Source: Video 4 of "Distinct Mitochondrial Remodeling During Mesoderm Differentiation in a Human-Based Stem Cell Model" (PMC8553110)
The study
The authors differentiate human pluripotent stem cells through mesoderm towards cardiomyocytes (CHIR99021, then the WNT inhibitor IWP2) and examine mitochondria and metabolism at successive stages.

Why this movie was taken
It documents the cells in the plate used for oxygen consumption measurements (Seahorse XFe96 analyzer). The cells come from the human induced pluripotent line Detroit-7, at the last stage (S5, days 12-15), when cultures contain cardiomyocytes and non-cardiac cells. Greyscale transmitted-light view, apparently unlabelled; no marker tells cell types apart. Single panel. The first and last frames show different fields, so the view changes during the file. The large round dark objects are not identified by the paper. Frame interval, playback speed and scale are not given; some frames are repeats.

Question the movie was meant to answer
What is the appearance and behaviour of the differentiated cells in this plate, and does anything change over time?

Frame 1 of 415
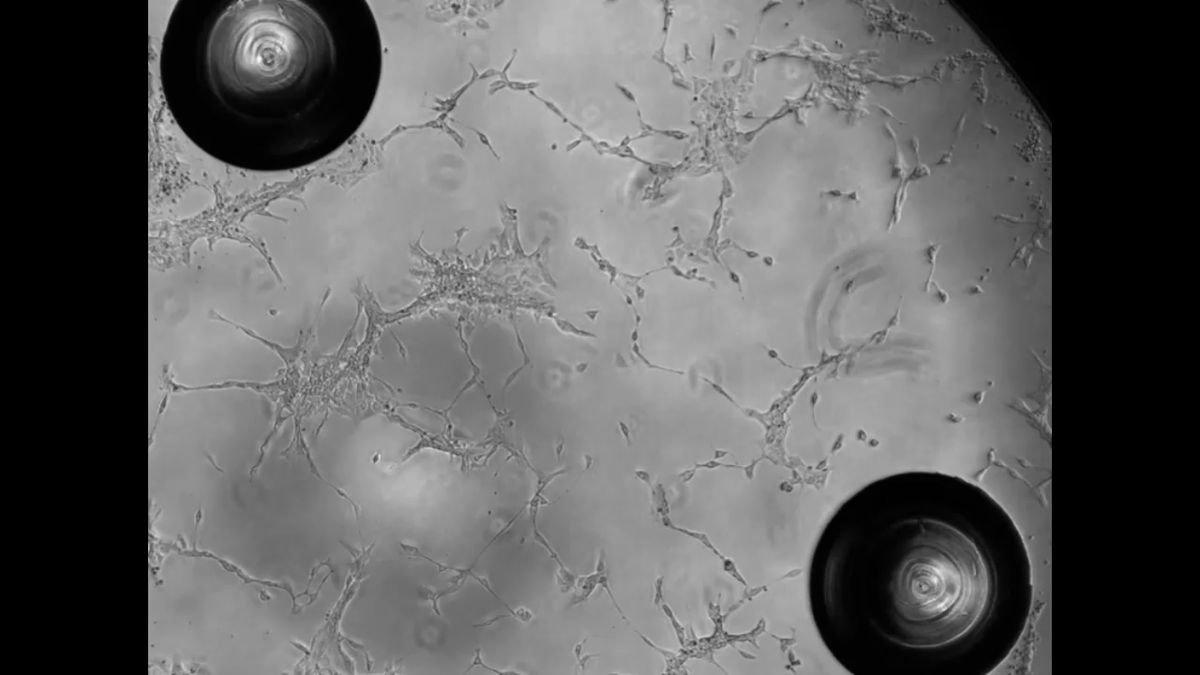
These are cells differentiated from the Detroit-7 human iPS line, a mix of cardiomyocytes and non-cardiac cells, attached to the floor of a Seahorse well. In cardiomyocytes generally, membrane depolarisation admits calcium, the sarcoplasmic reticulum releases more, and the sarcomeres shorten. Pumping that calcium back and cycling myosin both consume ATP, supplied largely by mitochondria as the cells mature, so oxygen consumption reports on this machinery. Gap junctions can spread the beat between touching cells. The movie asks whether the cells in this plate look healthy and whether any of them contract.

At this moment the culture is attached but far from confluent. Cells have gathered into dense islands joined by strands one or a few cells wide, with spindle-shaped cells reaching across bare substrate. The straight, tapered strands suggest that cells adhere to one another and pull on their neighbours, probably after replating. Most cells are spread, so they are probably viable; a few small rounded ones may be loosely attached, dividing or dying. Shape alone cannot identify cardiomyocytes, and one still cannot show beating; the islands and their strands are where coordinated shortening would be easiest to detect. The two large dark discs are not cells, and are probably the raised stops moulded into such wells.

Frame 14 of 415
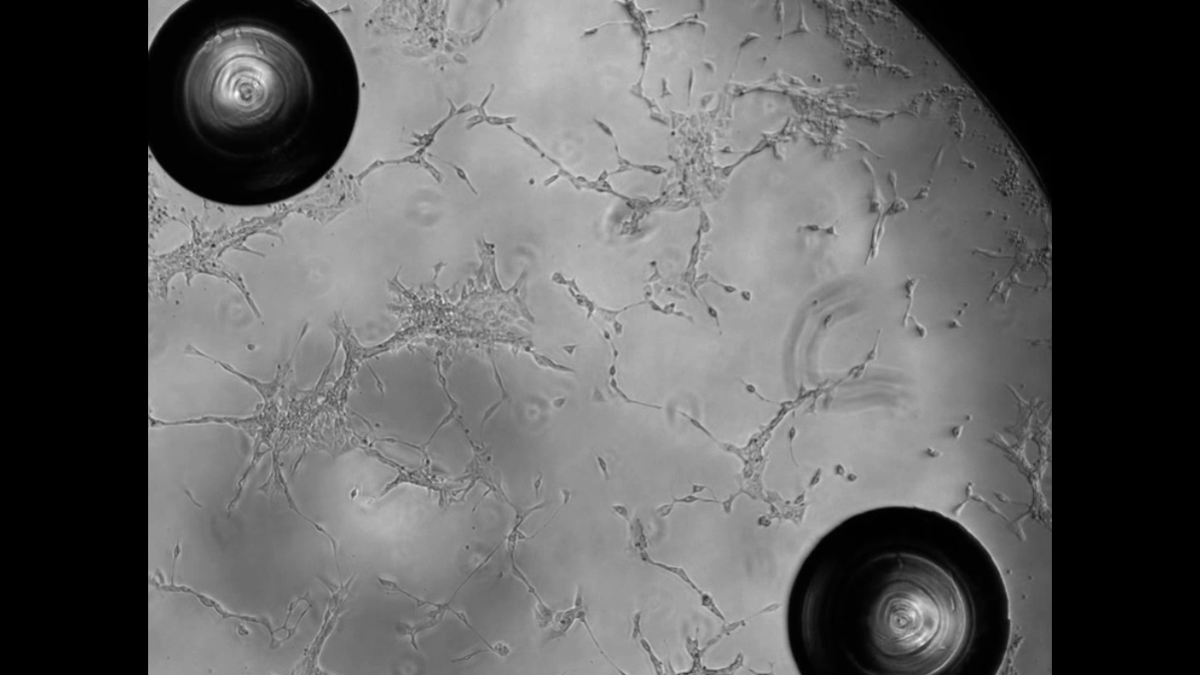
The branched island is already beating, although the shortening is far smaller than the movement of the plate. Islands, strands, spindle cells and both stops shift together as the plate is pushed. Once that shared shift is set aside, both lobes of the island are drawn slightly inward between frames 4 and 13 and are let out again by frame 14. The motion at its margins is well under a tenth of the width of a spindle cell, so it is easily missed by eye. Lone spindle cells on bare substrate show no such inward pull, which makes moving plastic a poor explanation.

By frame 14 the cluster beside the upper stop is the one held shortened. In cardiomyocytes a calcium release shortens the sarcomeres and its re-uptake lets them lengthen, so cyclic shortening here probably reports cardiomyocytes inside the dense islands. Two clusters active at different moments suggests more than one rhythm, though plate steps fall at the same frames and make this first cycle the least certain.

The small rounded cells keep their places relative to spread neighbours as the well moves, so they are probably at least loosely attached.

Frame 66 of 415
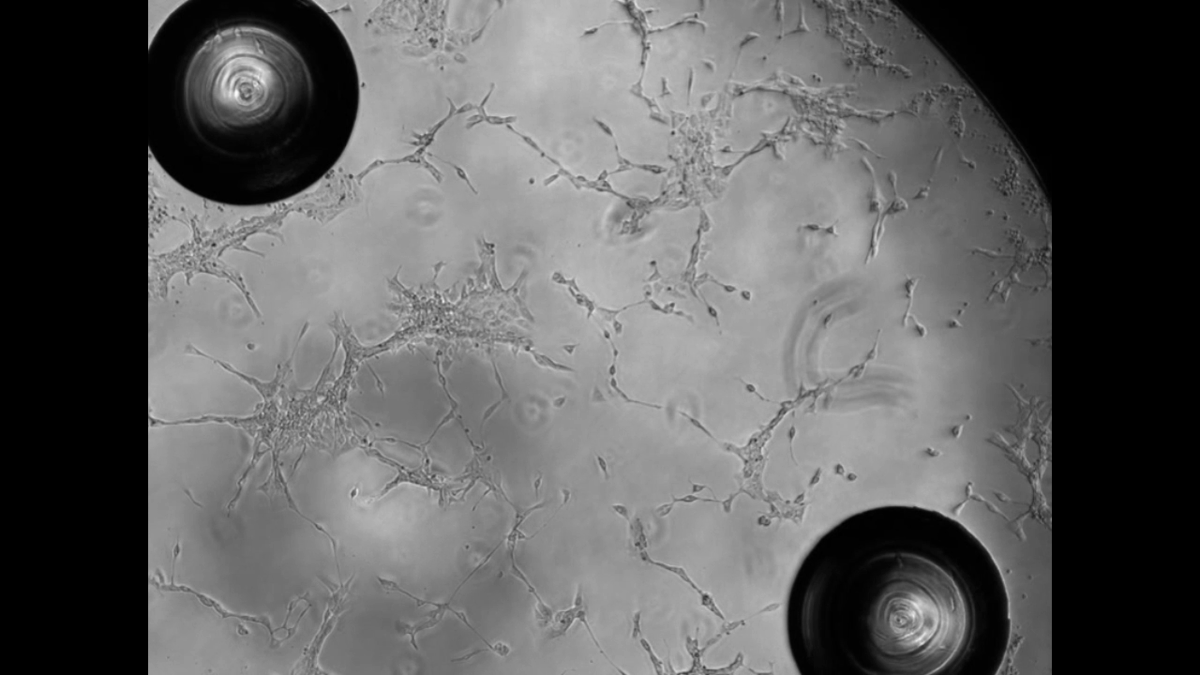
The cells beat in this stretch, and with the plate now still the pulses are clearer. The cluster beside the upper stop finishes lengthening by about frame 24. The branched island then shortens at frames 32–39 and again at 52–59, both lobes together, with its margins pulled in by roughly half a percent of its length. Between those two beats, at frames 44–48, the cluster beside the upper stop and another at the edge of the field shorten instead. Each contraction appears abruptly, and some relaxations are spread over several images, as expected if calcium re-uptake is slower than release.

The two lobes of the island moving together suggests that gap junctions couple its cardiomyocytes, while the different timing of its neighbours suggests that they follow another pacemaker. The lone spindle cells and long strands near the rim show at most faint movement, so contraction is concentrated in the dense islands. Contracting cells spend ATP on myosin and on pumping calcium, so some of this well's oxygen use should come from beating. By frame 66 every cluster is at rest between beats.

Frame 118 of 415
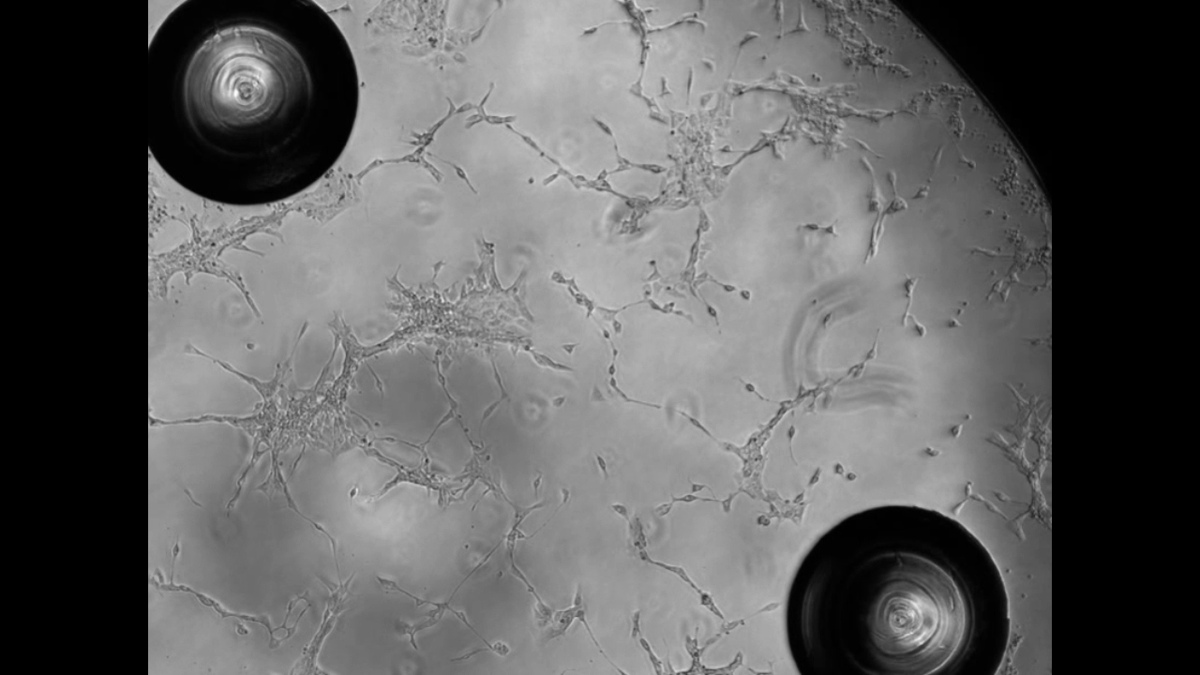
The clusters keep beating, in two alternating groups. Cells beside the upper stop and those at the edge of the field shorten at frames 72–83. The branched island follows with a weaker beat at frames 84–87. The first group contracts again at frames 97–106, and the island at 107–112. Each group repeats about every 22 to 30 frames, but no frame interval is given, so this cannot be turned into beats per minute. The recorded view also refreshes only about once every few frames, so the exact onset and duration of each beat are uncertain.

A similar interval with a lag between groups could mean two pacemakers of nearly equal rate, or a slow relay of excitation from one group to the other. The weaker beat at frame 84 may simply be one caught after its peak.

Between beats the cells return to the same outlines, so the contraction is elastic and does not detach them. Frame 118 falls in such a pause, when a still image would look quiescent.

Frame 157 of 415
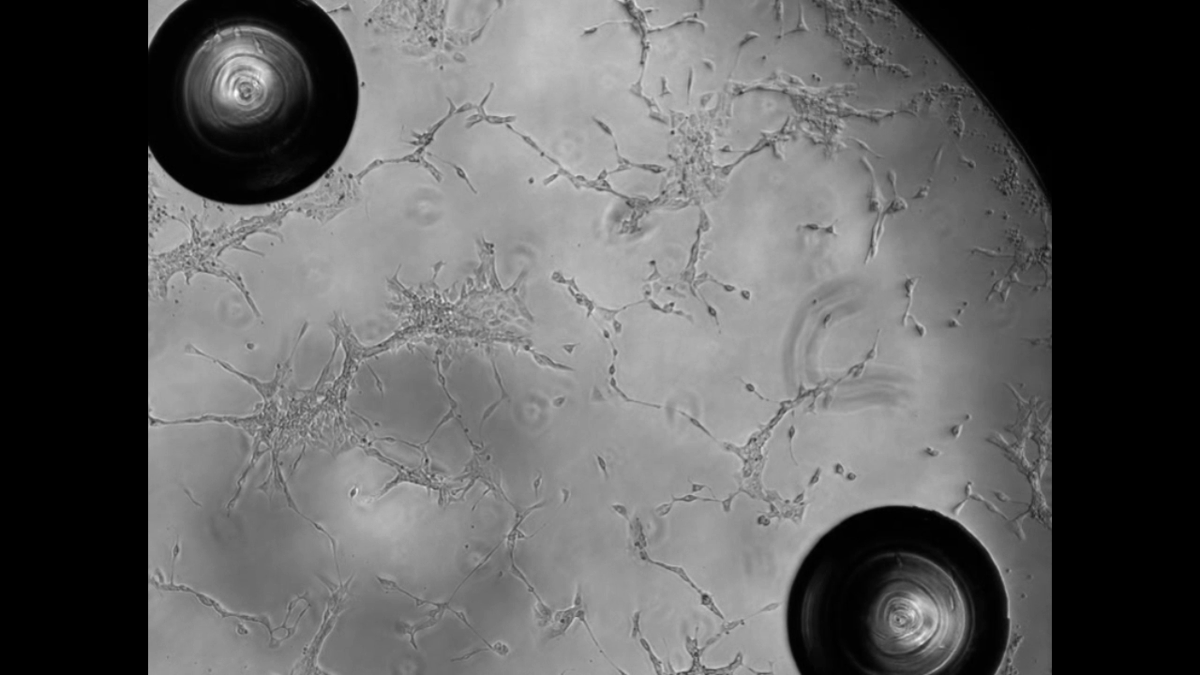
The cells go on beating, and the timing between groups now changes. The clusters beside the upper stop shorten at frames 124–131, and the branched island takes over from frame 132 to about 143. At frame 154 both groups are shortened in the same images for the first time. If a fixed relay joined them, the lag should have stayed the same; its closing fits pacemakers with slightly different rates drifting into step, although the coarse sampling could hide a short delay. No cell visibly divides, detaches or crawls.

The patchy coverage matters for the assay. The Seahorse analyzer reads oxygen use from a whole well, so the signal would sum beating islands, sparse spindle cells that do not visibly contract and any non-cardiac cells. Beating adds demand only in part of this population. A low reading could reflect few cells, few contracting cells or low mitochondrial activity per cell, which is why such rates are generally normalised to cell number, DNA or protein.

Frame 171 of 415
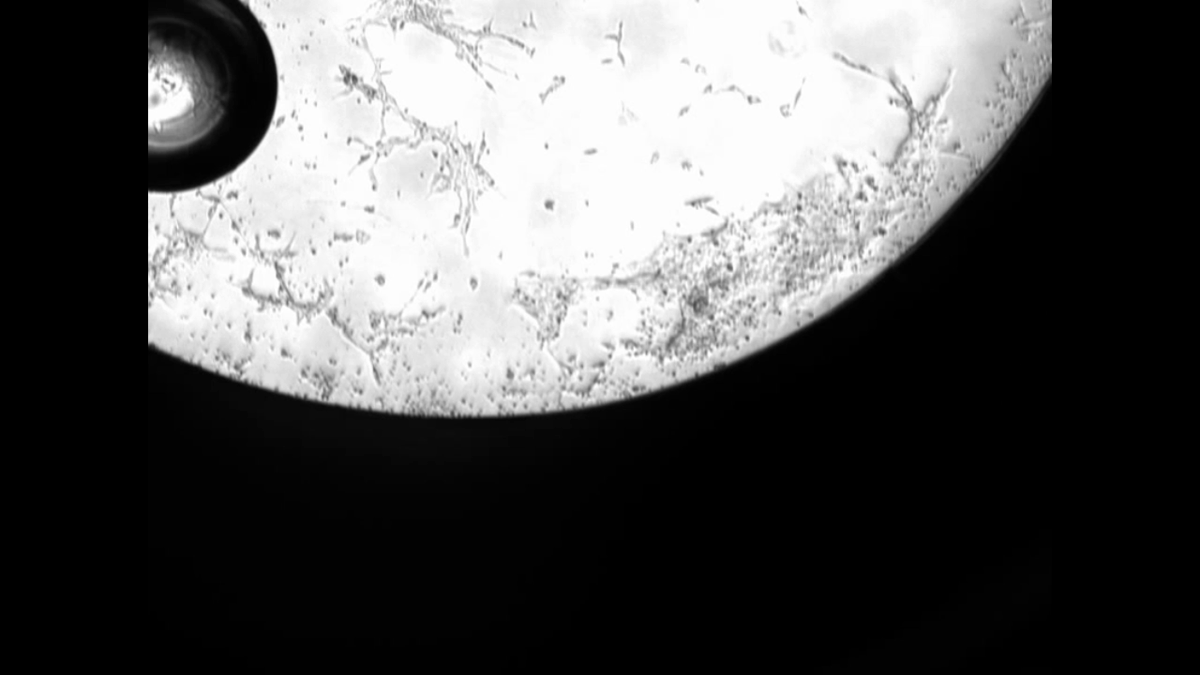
These are different cells, not the earlier ones changed. As the first well left the view, its branched island was still shortened while the cluster beside the upper stop had relaxed. The view then passed the rim, crossed what is probably the plastic wall, and reached the edge of what appears to be a neighbouring well. The earlier islands therefore give no sign of having retracted or died.

Here the cells are spread less evenly. A broad, crowded mass and many small rounded bodies line the rim, while the interior holds a few branched clusters and isolated spindle cells. Cells probably drifted outward as they settled after plating, as swirling or convection often causes in small wells, then adhered where they landed. The rounded bodies could be poorly attached cells, dying cells or debris. Overexposure may hide thin, flat cells, so the interior may be less bare than it looks.

Such differences between wells would add to the spread in oxygen readings. Beating cannot be judged at the instant of arrival, while the plate is moving.

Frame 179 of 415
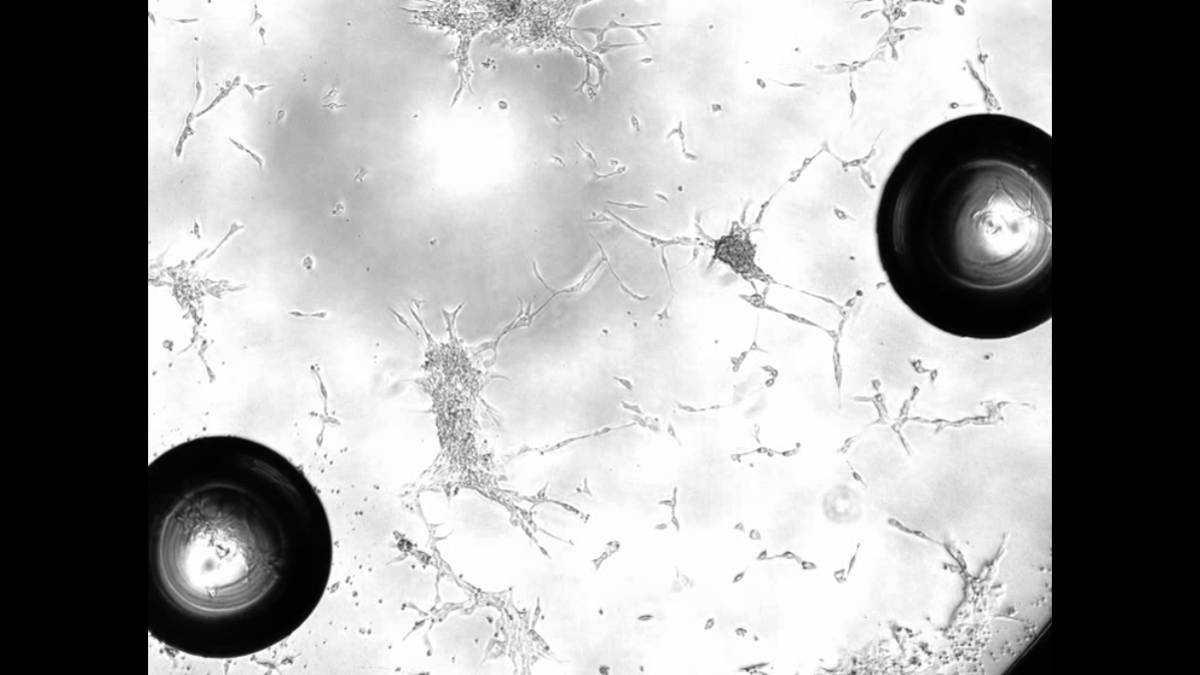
The cells show no change of shape here that can be separated from travel; the plate moved inward from the rim of this same well, as the shared elongated island and branched cluster show. The pause before the last move is essentially one image held for several frames, so its stillness says nothing about beating.

The interior now proves better populated than my last note implied. Its cells have gathered into an elongated, crowded island and a small, compact knot, both sending out tapered strands. The knot is darker, probably because its cells are piled several deep and scatter more light. Such compaction fits cell–cell adhesion and actomyosin tension outcompeting attachment to the substrate, although cells replated as a clump would look similar.

The first well's beats came from its dense islands, and in other stem-cell cultures cardiomyocytes gathered into dense aggregates form a connected beating network (PMC8370973). The elongated island and the knot are therefore good places to look for contraction, but their shape alone does not identify cardiomyocytes.

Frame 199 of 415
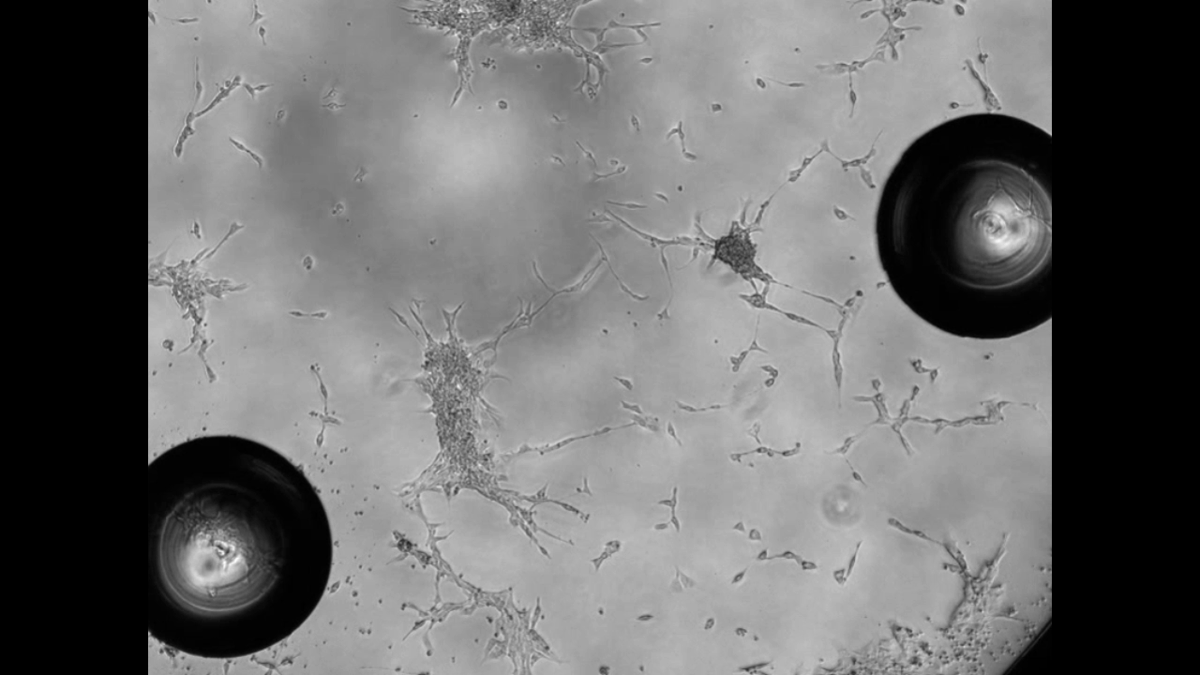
The second well is beating as well. At frame 185, with the view still overexposed, the elongated island draws in along its length, and the branched mass near the rim and the string of cells beside the island shorten in the same image. By frame 189 the visible edge of the large cluster beyond the island has shortened too. They ease out over the following images and are at rest by frame 199. There the small compact knot is shortened instead, so it does not follow the other clusters' beat directly.

The contraction pulls the island's margins inward by about one percent of its length, roughly twice the fractional shortening of the first well's branched island. Denser packing or more cardiomyocytes could explain that.

The thinnest processes faded and came back with the illumination, so the cells did not retract and regrow them. With the exposure lowered, fine tapered extensions link cells along the strands, but no continuous thin sheet appears in the gaps. That weakens my suggestion that many flat cells were hidden: coverage looks truly sparse.

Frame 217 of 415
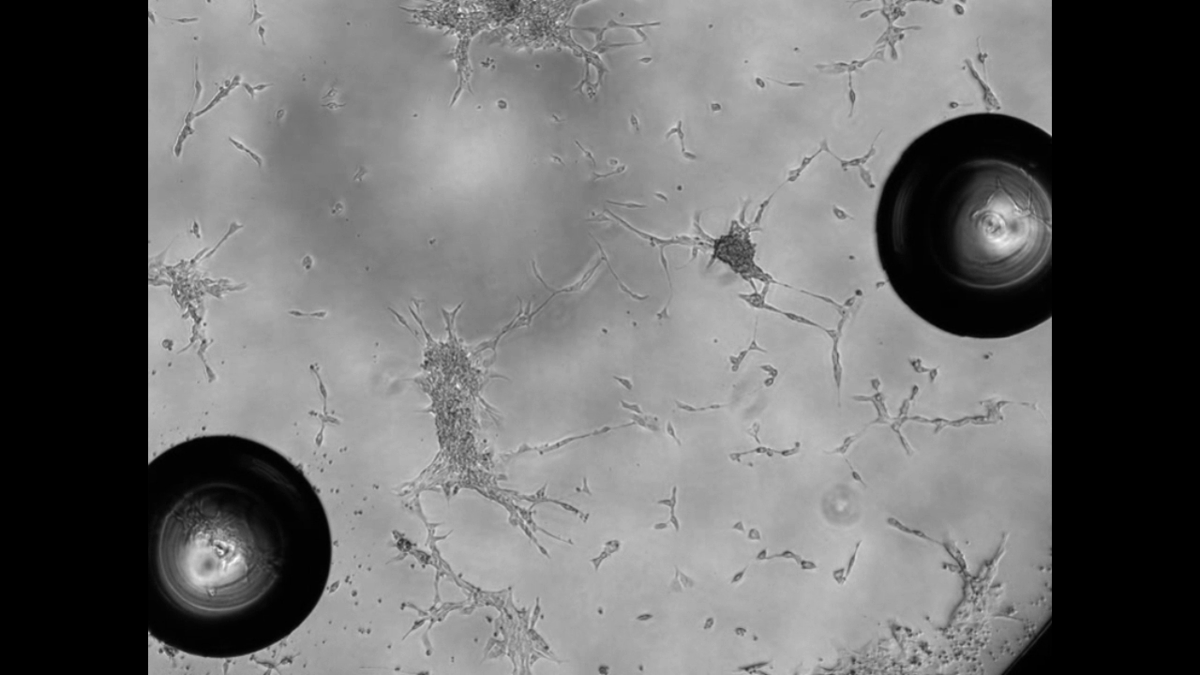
The compact knot lets go of its beat. It is shortened at frame 199 and lengthens by frame 202, mainly across one axis, with its shape changing by about one percent. The elongated island, the mass near the rim and the large cluster meanwhile stay at rest through frame 217. The knot's contraction outlasting a beat that the others had already finished shows that it has its own timing, even though fine processes reach toward it from the island's chain.

The paired strands from the knot to the spindle cells near the stop make poor strain gauges. Any pull on their far junction is no larger than the slow wandering seen there between beats, so most of the knot's shortening appears to be taken up close to its body. Thin strands anchored along the substrate could absorb it in this way.

The long quiet stretch that follows is a pause between beats, not quiescence. Straight strands persist through it, so their tautness is probably carried by non-muscle actomyosin and adhesions, which cardiomyocytes and non-cardiac cells share.

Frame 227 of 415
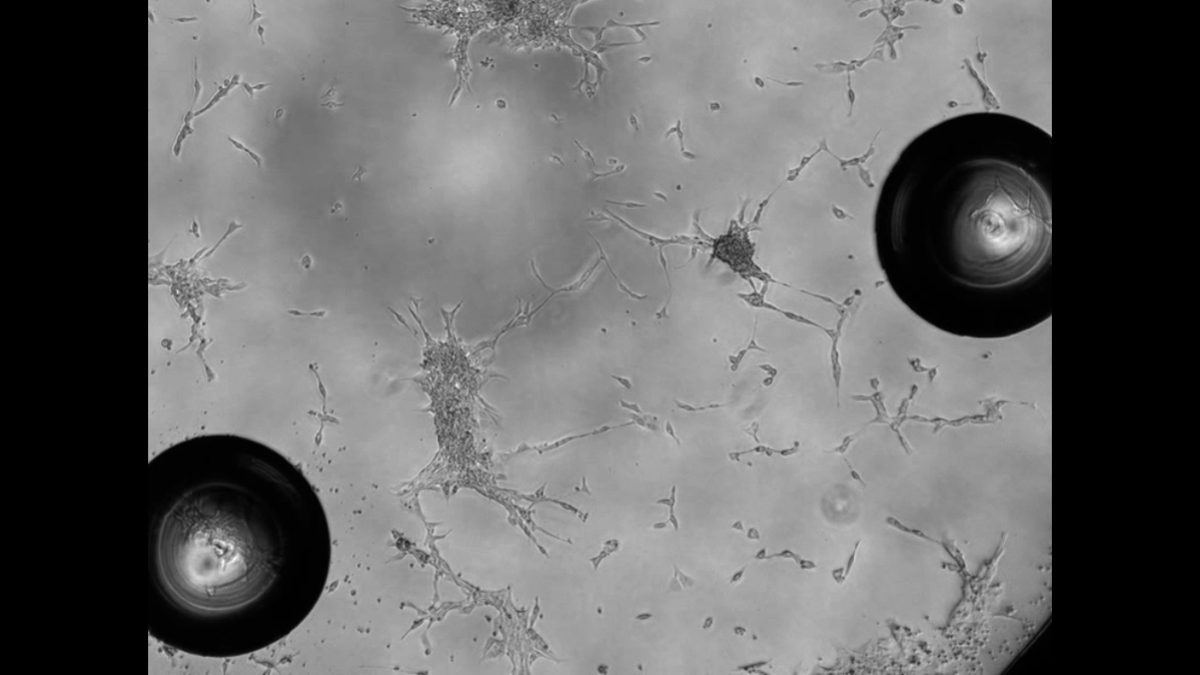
Several separate clusters contract in the same image. At frame 219 the elongated island, the branched mass near the rim and the edge of the large cluster all draw inward, each toward its own middle, and they relax in steps until about frame 226. The plate's slight offset is shared by cells and stops and cannot produce these converging movements. As they finish, at frame 227, the knot shortens.

Clusters parted by apparently bare substrate beating together suggests an electrical link through thin strands or the crowded rim, or pacemakers whose similar rates happen to coincide. Cardiomyocyte groups joined only by fibroblasts can synchronise and at times lose synchrony (PMC3123623), so connecting cells need not contract themselves. The branching chain of cells and lone spindle cells near the stop stay still, either because they lack working sarcomeres or because they are not excited.

The knot contracting later means it is either reached by a delayed signal or driven by its own pacemaker.

